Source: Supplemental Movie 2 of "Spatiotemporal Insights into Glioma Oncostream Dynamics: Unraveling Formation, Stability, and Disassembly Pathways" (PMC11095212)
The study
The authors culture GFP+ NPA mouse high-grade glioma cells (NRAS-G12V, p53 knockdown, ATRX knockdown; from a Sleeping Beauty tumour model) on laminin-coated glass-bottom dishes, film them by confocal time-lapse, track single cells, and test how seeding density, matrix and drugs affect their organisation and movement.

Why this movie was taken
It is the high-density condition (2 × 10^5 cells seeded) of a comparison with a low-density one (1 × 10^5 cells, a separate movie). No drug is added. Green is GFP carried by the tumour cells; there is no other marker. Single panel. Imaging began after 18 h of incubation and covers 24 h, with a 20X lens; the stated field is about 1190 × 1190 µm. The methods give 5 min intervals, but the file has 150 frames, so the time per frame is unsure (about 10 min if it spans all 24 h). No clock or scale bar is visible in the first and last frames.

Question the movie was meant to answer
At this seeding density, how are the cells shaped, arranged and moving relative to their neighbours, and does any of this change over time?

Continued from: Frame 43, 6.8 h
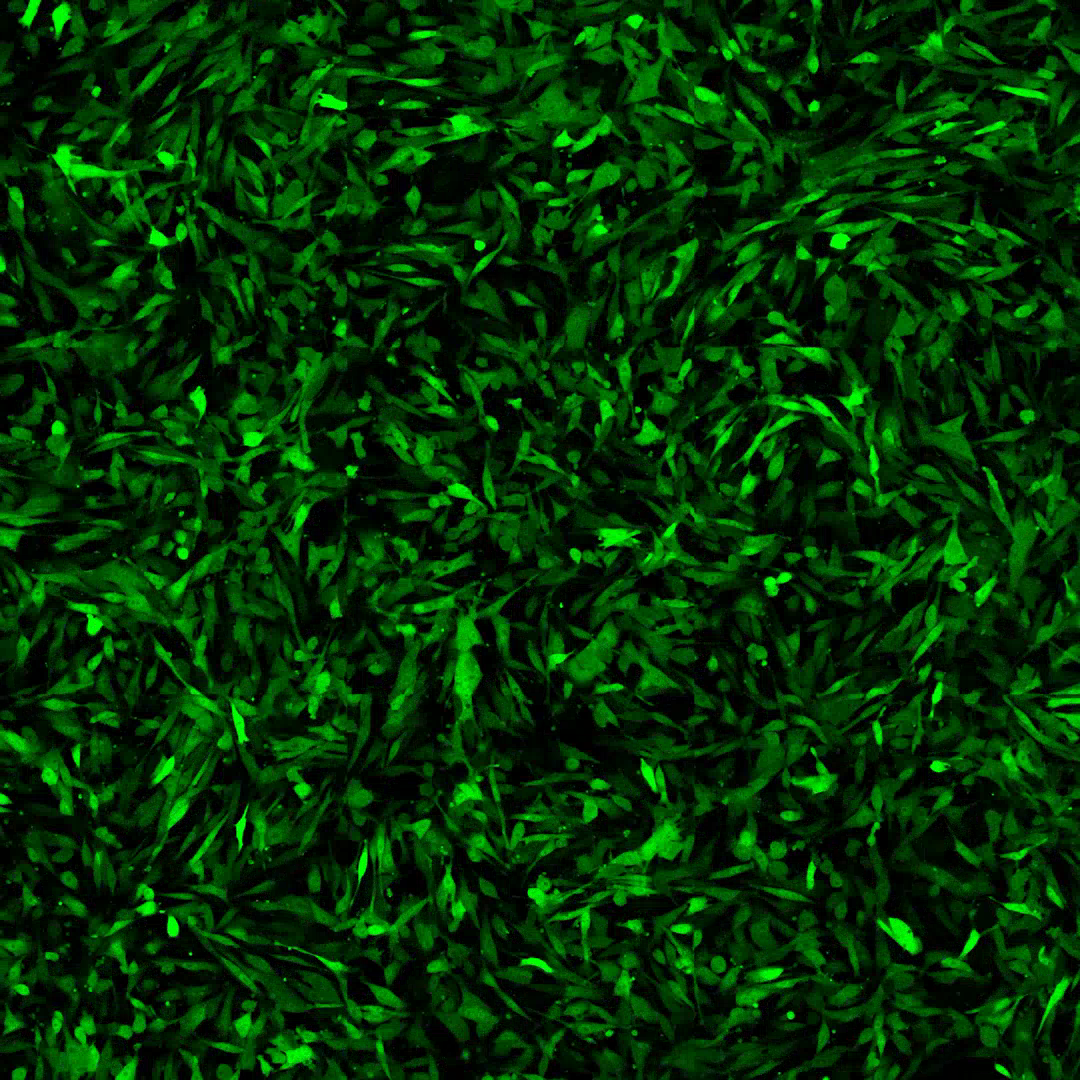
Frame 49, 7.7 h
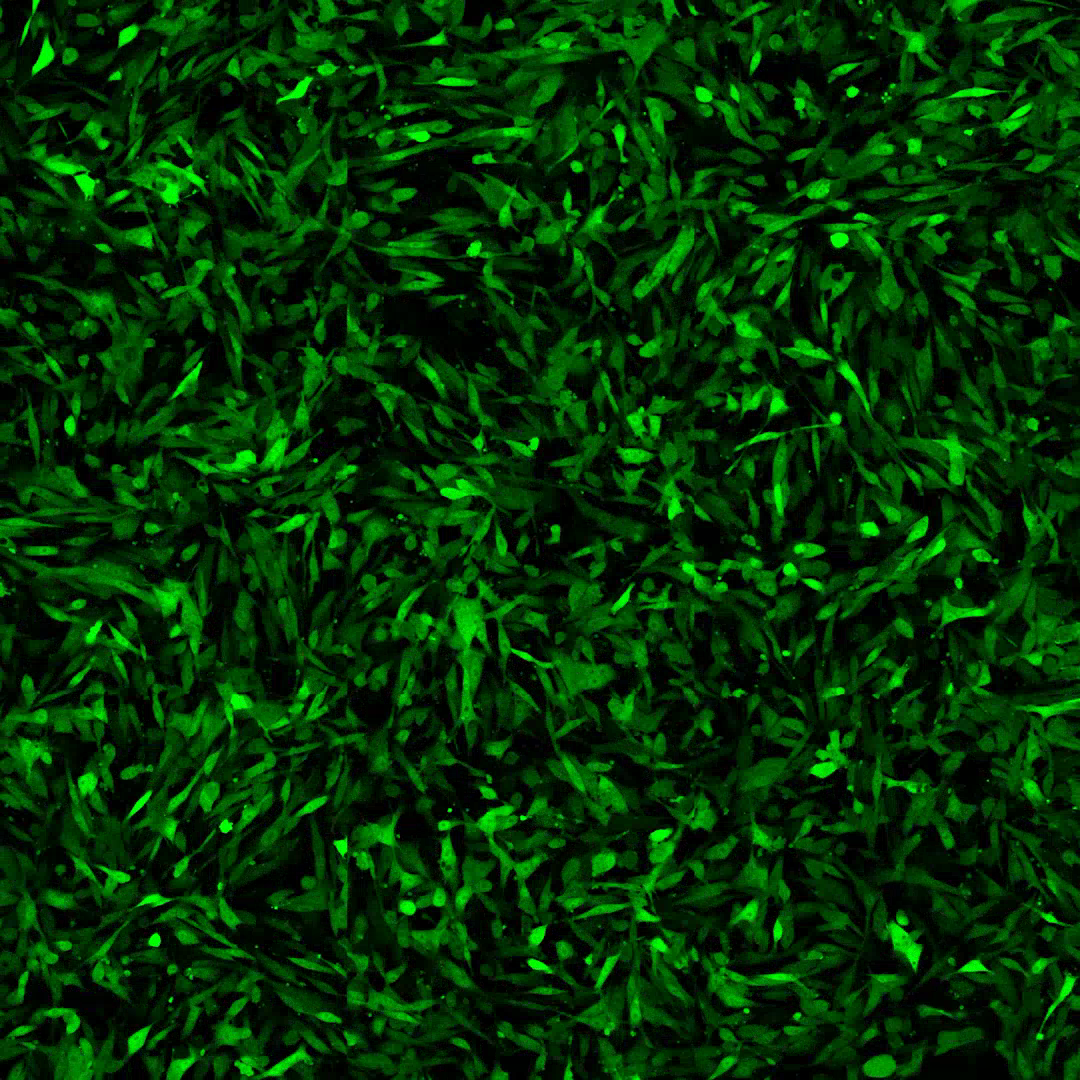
The nested arch in the upper right comes apart, so its curved order lasted only about an hour and never became a sustained rotation. Its spindles lose their common curve by about 7.2–7.4 h. Afterwards one very thin process, roughly 100 µm long, runs to a bright compact body that barely moves; this could be a stretched cell whose rear has not released, or two cells overlapping. Beside the arch, a many-cornered bright cell becomes triangular and then a steep spindle almost in place. Repolarisation of individual cells could dissolve the curve just as alignment with neighbours may have built it.

Not every patch dissolves: a large elongated cell to the upper left keeps its steep axis and position, with several neighbours still parallel. The compact cell above the former arch also stays put and undivided, which makes ordinary mitotic rounding unlikely.

A gap widens in the upper centre while the one below the giants partly fills, again consistent with redistribution. The left giant's bulk slides roughly 50 µm along its own long axis, away from the gap below, while a long extension still reaches back toward it; the right one spreads into a polygon now about 40 µm from its first site. Both therefore move, only slowly.

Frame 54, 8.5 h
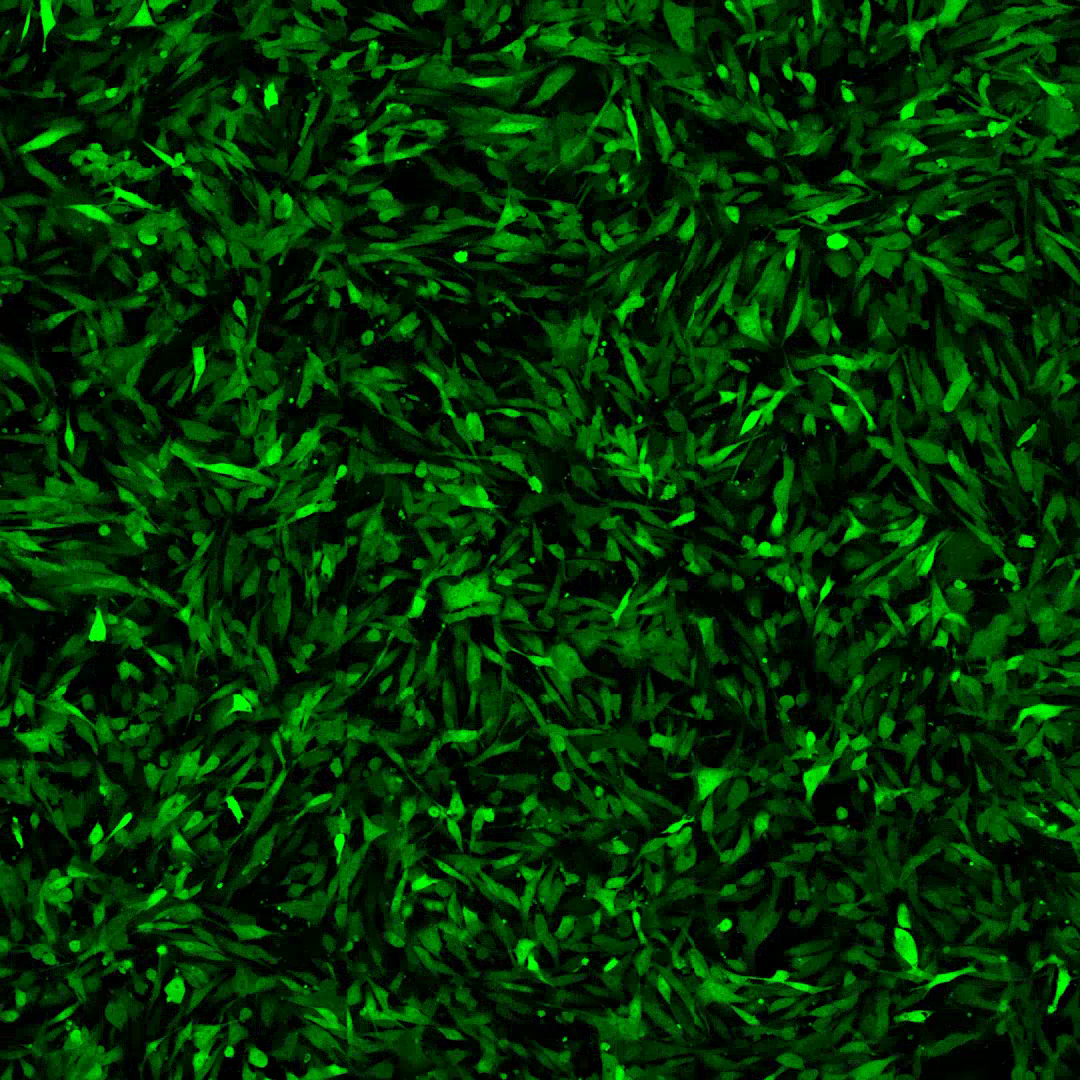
The left giant has now released its rear. Its long downward extension remains until about 8.1 h, is then drawn in or lost within 10–20 min, and the cell spreads sideways into a broad polygon. Local adhesion release with myosin contraction would explain this. Its body shifts a further 25 µm or so in the direction it was already moving and now lies nearly 100 µm from its site at 0 h, so it crawls rather than staying anchored. A dimmer spindle with its own nucleus is left where the extension ran, so part of that extension may have been an overlapping neighbour.

Around the former arch, the very thin process vanishes by 7.9 h, consistent with rear retraction, though separation of overlapping cells remains possible. Two bright cells nearby shorten, then extend as spindles with converging axes by 8.4–8.5 h. Steep spindles form a tidier patch above them, so order is rebuilt without rotation. A round GFP-free hole in one cell there fades after about half an hour; it could be a vacuole or an enclosed space.

The compact bright cell still neither moves nor divides. The upper-central gap partly refills, and no shared stream appears.

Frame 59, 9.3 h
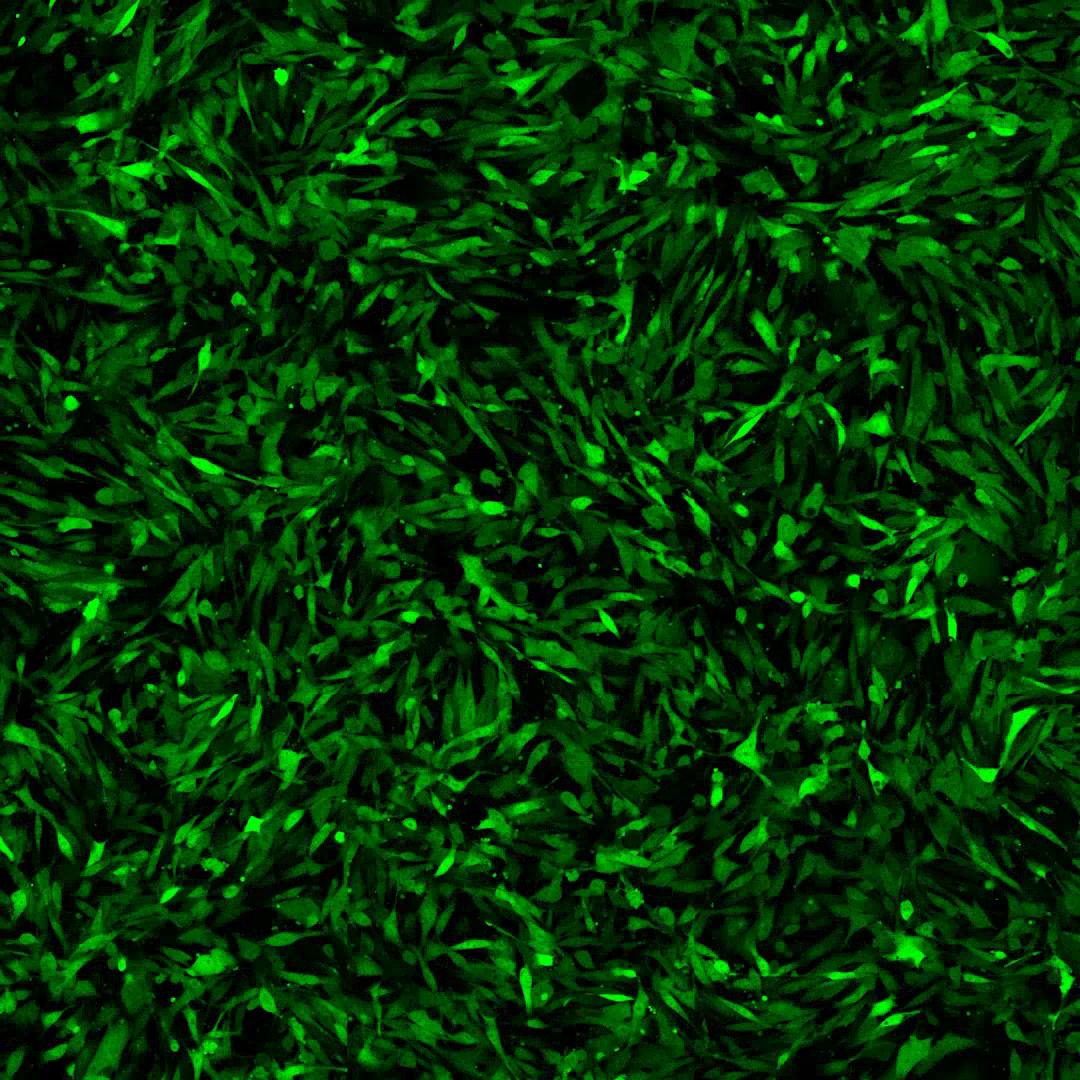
The glioma cells still behave individually at close range. Two bright polygonal cells to the lower right of the giants, less than 120 µm apart, take different courses: one travels roughly 50 µm in about 50 min, extending thin branches ahead and ending star-shaped, while the other changes outline almost in place. Winning protrusions and timely rear release could give one cell net travel, but adhesion is not visible here. Shape change therefore does not always substitute for travel, as earlier examples might suggest.

The left giant contracts from a broad polygon into a steep, narrow shape after about 8.9 h and keeps creeping the same way, now more than 110 µm from where it began. Below it, steep spindles again form a parallel comb. Across the field, neighbours are becoming slightly better aligned than at any time in the first seven hours, the first sign that local order is being kept rather than merely exchanged. A sharply bounded void, roughly 40 µm wide, opens at upper centre by 8.9–9.0 h and persists; neighbours may have retracted around it, or a cell lacking GFP may occupy it.

The long-lived compact cell is no longer identifiable; spreading, departure or division all remain possible. Differently oriented patches still adjoin, without a common stream.

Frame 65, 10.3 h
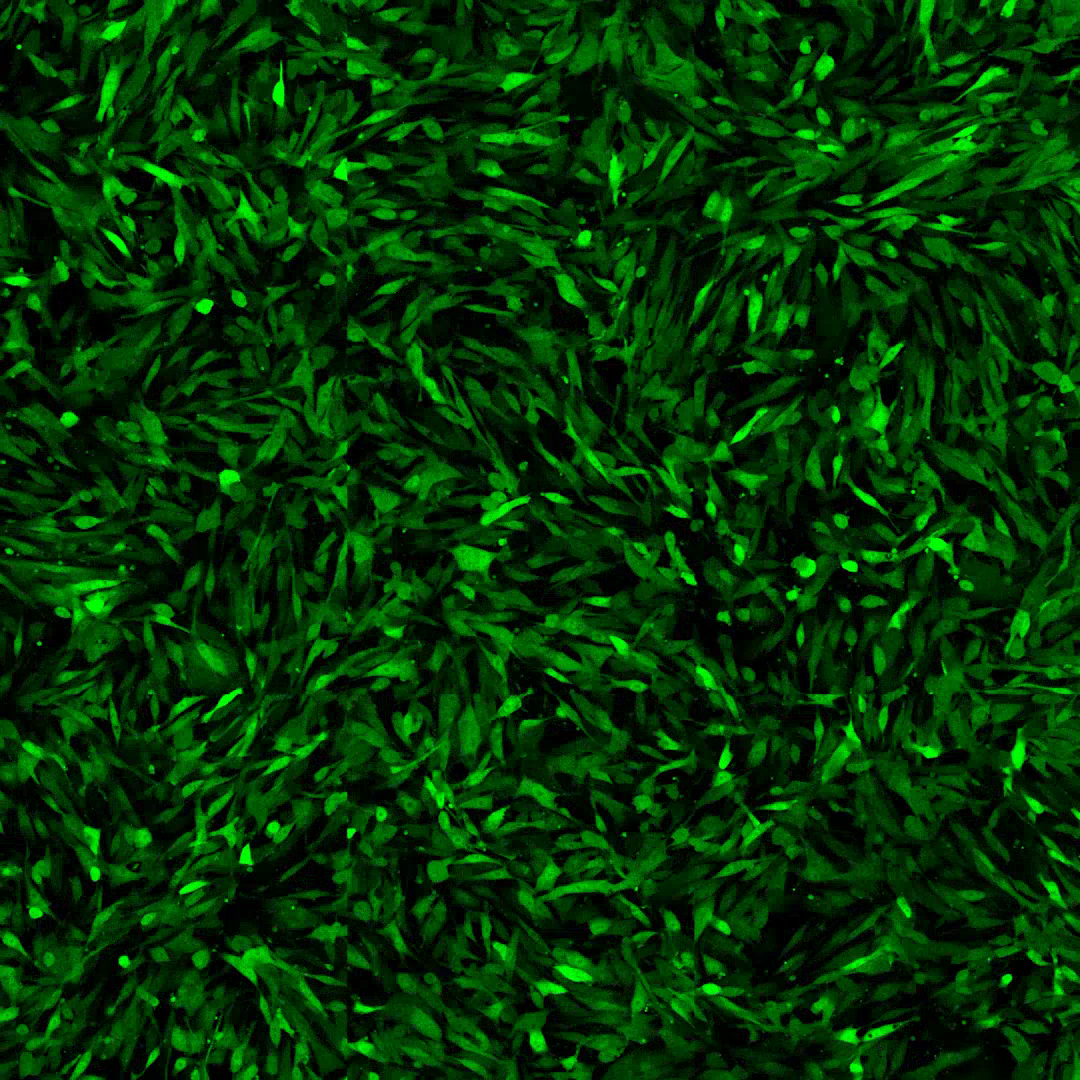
The glioma cells still choose their paths singly, even where they touch. The star-shaped cell below and to the right of the giants stretches toward its polygonal neighbour by 9.5 h, and the two form a branched mass until about 10.1 h. By 10.3 h only separate, smaller profiles remain, which fits temporary contact or overlap better than fusion, though I cannot assign each profile to a cell. Nearby, a bright triangular cell appears to move about 50–60 µm toward this site and changes shape repeatedly, while the tall bright cell beside it hardly travels, so no shared stream carries both.

Order is clearer at larger scale. In the upper right, cell axes turn from steep to shallow and back to steep across roughly 350–400 µm, a pattern already present at 9.3 h; curvature here may therefore outlast the smaller arch that dissolved. At lower left, spindles fan around a gap from about 10.0 h, possibly an orientation defect where differently aligned patches meet. The upper-central void loses its sharp outline as cells encroach, favouring free space over a stationary GFP-negative cell.

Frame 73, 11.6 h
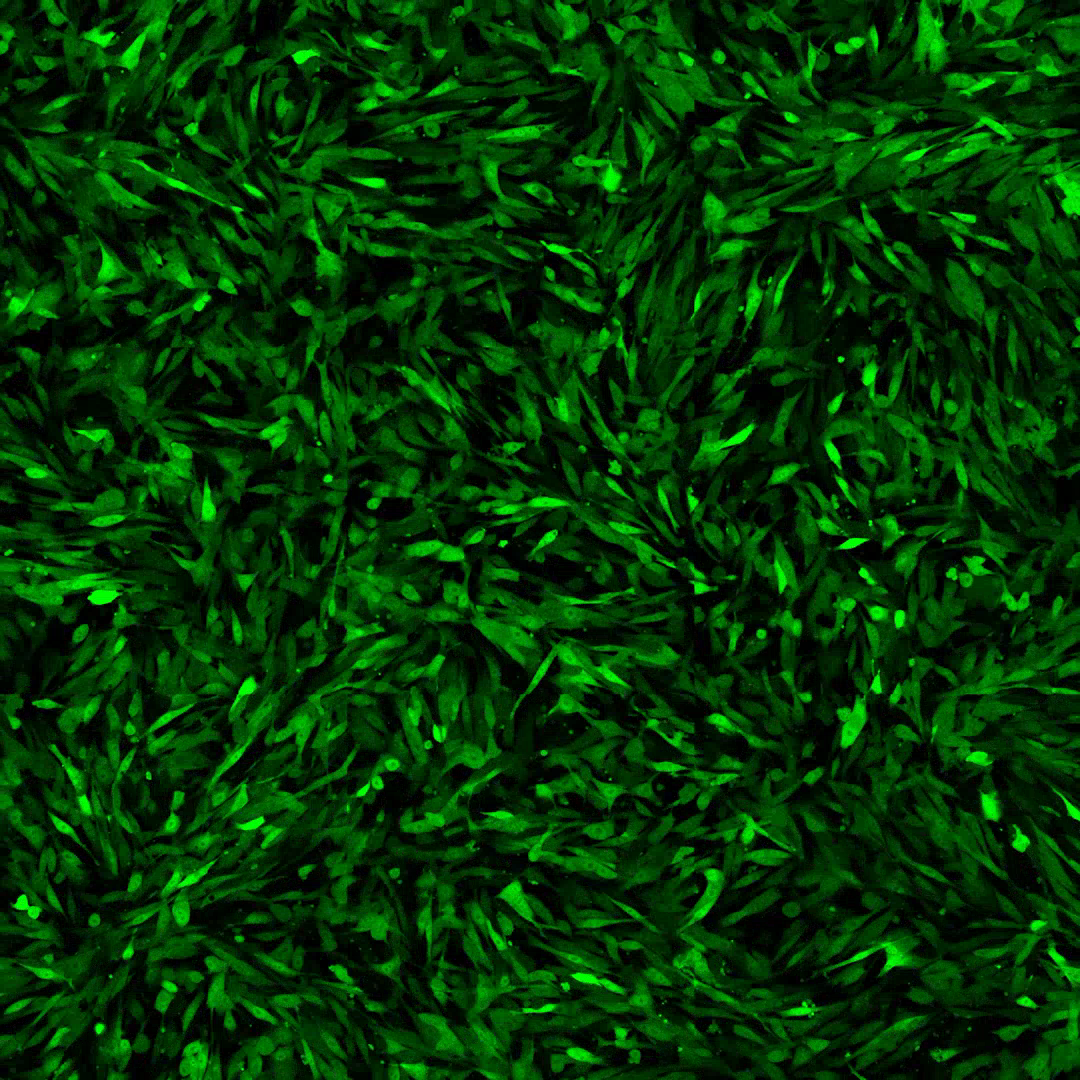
The glioma cells are starting to slow as local order sharpens, still without a common stream. Tracked bright cells now step about 15% more slowly than at 8 h, and cell axes stay correlated over about 60 µm, nearly double the starting distance. A compact, rounded bright cell right of centre spreads into a polygon by about 10.8 h, then narrows into a steep spindle by 11.4 h, shifting only about 25 µm and with no daughter seen. Renewed adhesion followed by polarised protrusion would explain this better than mitosis.

Mitosis does occur elsewhere: in the steep comb below the giants, a cell rounds at 11.1 h and by 11.3 h is two, and the daughters pull apart along the comb's axis and spread again by 11.6 h. Division thus adds cells without breaking local alignment.

Below the centre, a short bright cell appears to stretch into a spindle roughly 90–100 µm long between 10.8 and 11.4 h, crossing its neighbours' axis. Crowding therefore biases orientation but does not dictate it. Above, spindles gather by 11.1–11.6 h into a diagonal band pointing into a gap, which partly fills. The large upper-right arch persists. At lower left, axes still fan as the gap narrows, so the misalignment probably does not depend on empty space.

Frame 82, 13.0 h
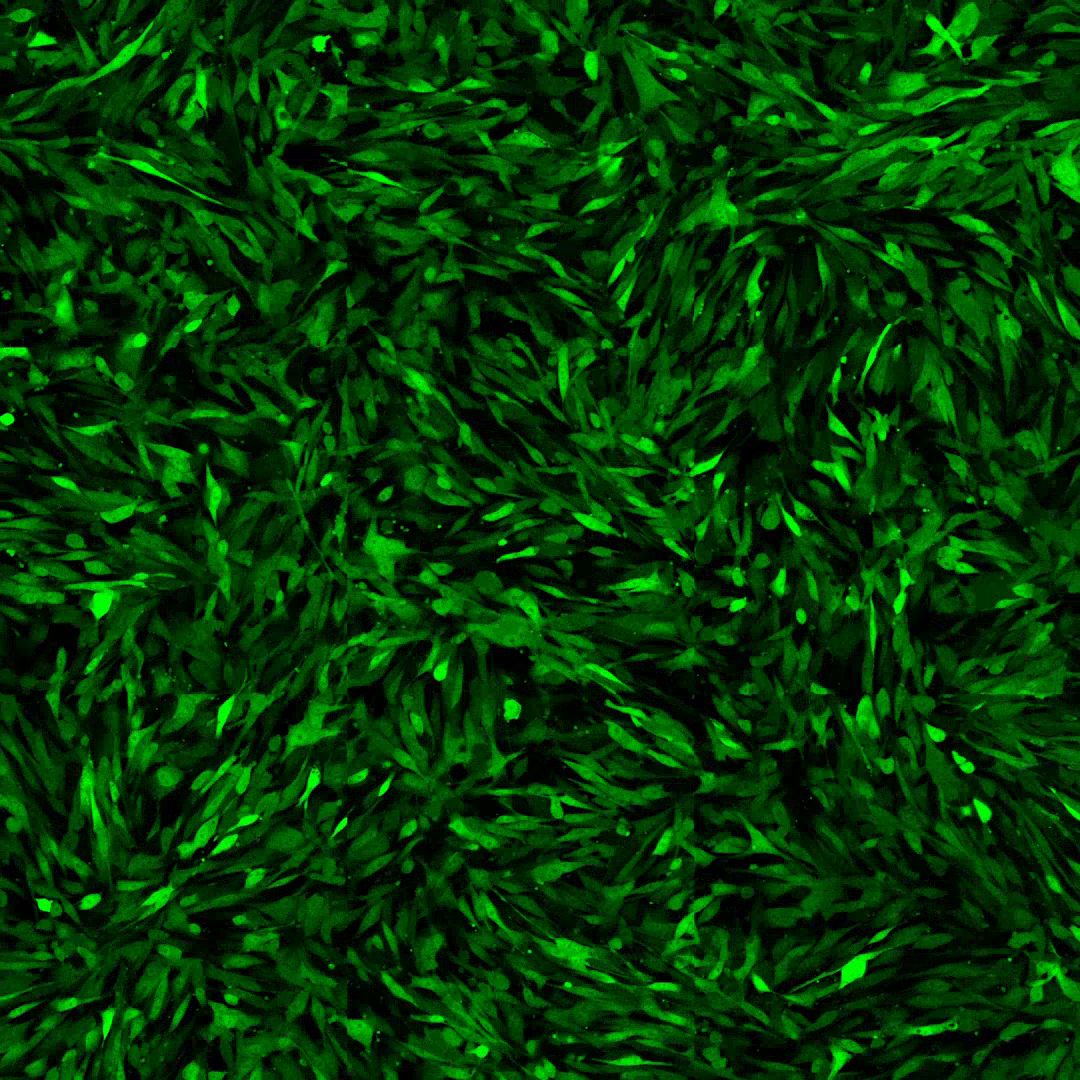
The glioma cells are sharpening their order patch by patch, still without a visible common stream. Below and right of the giants, mixed, loosely packed shapes give way from about 12.2 h to a broad band of diagonal spindles. Farther right, steep spindles gather into a narrow column. Disordered, rounder cells persist between these domains, as expected where incompatible axes meet.

In that column a bright cell, already separate from the tall bright profile at 11.6 h, creeps past it, draws out into a thin spindle by 12.6 h and ends roughly 60–70 µm farther along, while the tall cell stays put. Neighbours sliding past each other along a shared axis explains this; no mitotic rounding was seen. The long spindle crossing its neighbours shortens after 12.2 h into a compact cell beside the gap. The left giant, by contrast, now travels about 65 µm sideways in under an hour and a half, so its great size does not hold it in place.

The upper-right arch becomes clearer, with spindles fanning beneath its crest like a comet-shaped (+1/2) orientation defect. In glioma cultures such defects can move, annihilate in pairs or stay stable (PMC12247727); here, circulation remains unproven. The lower-left fan also persists.

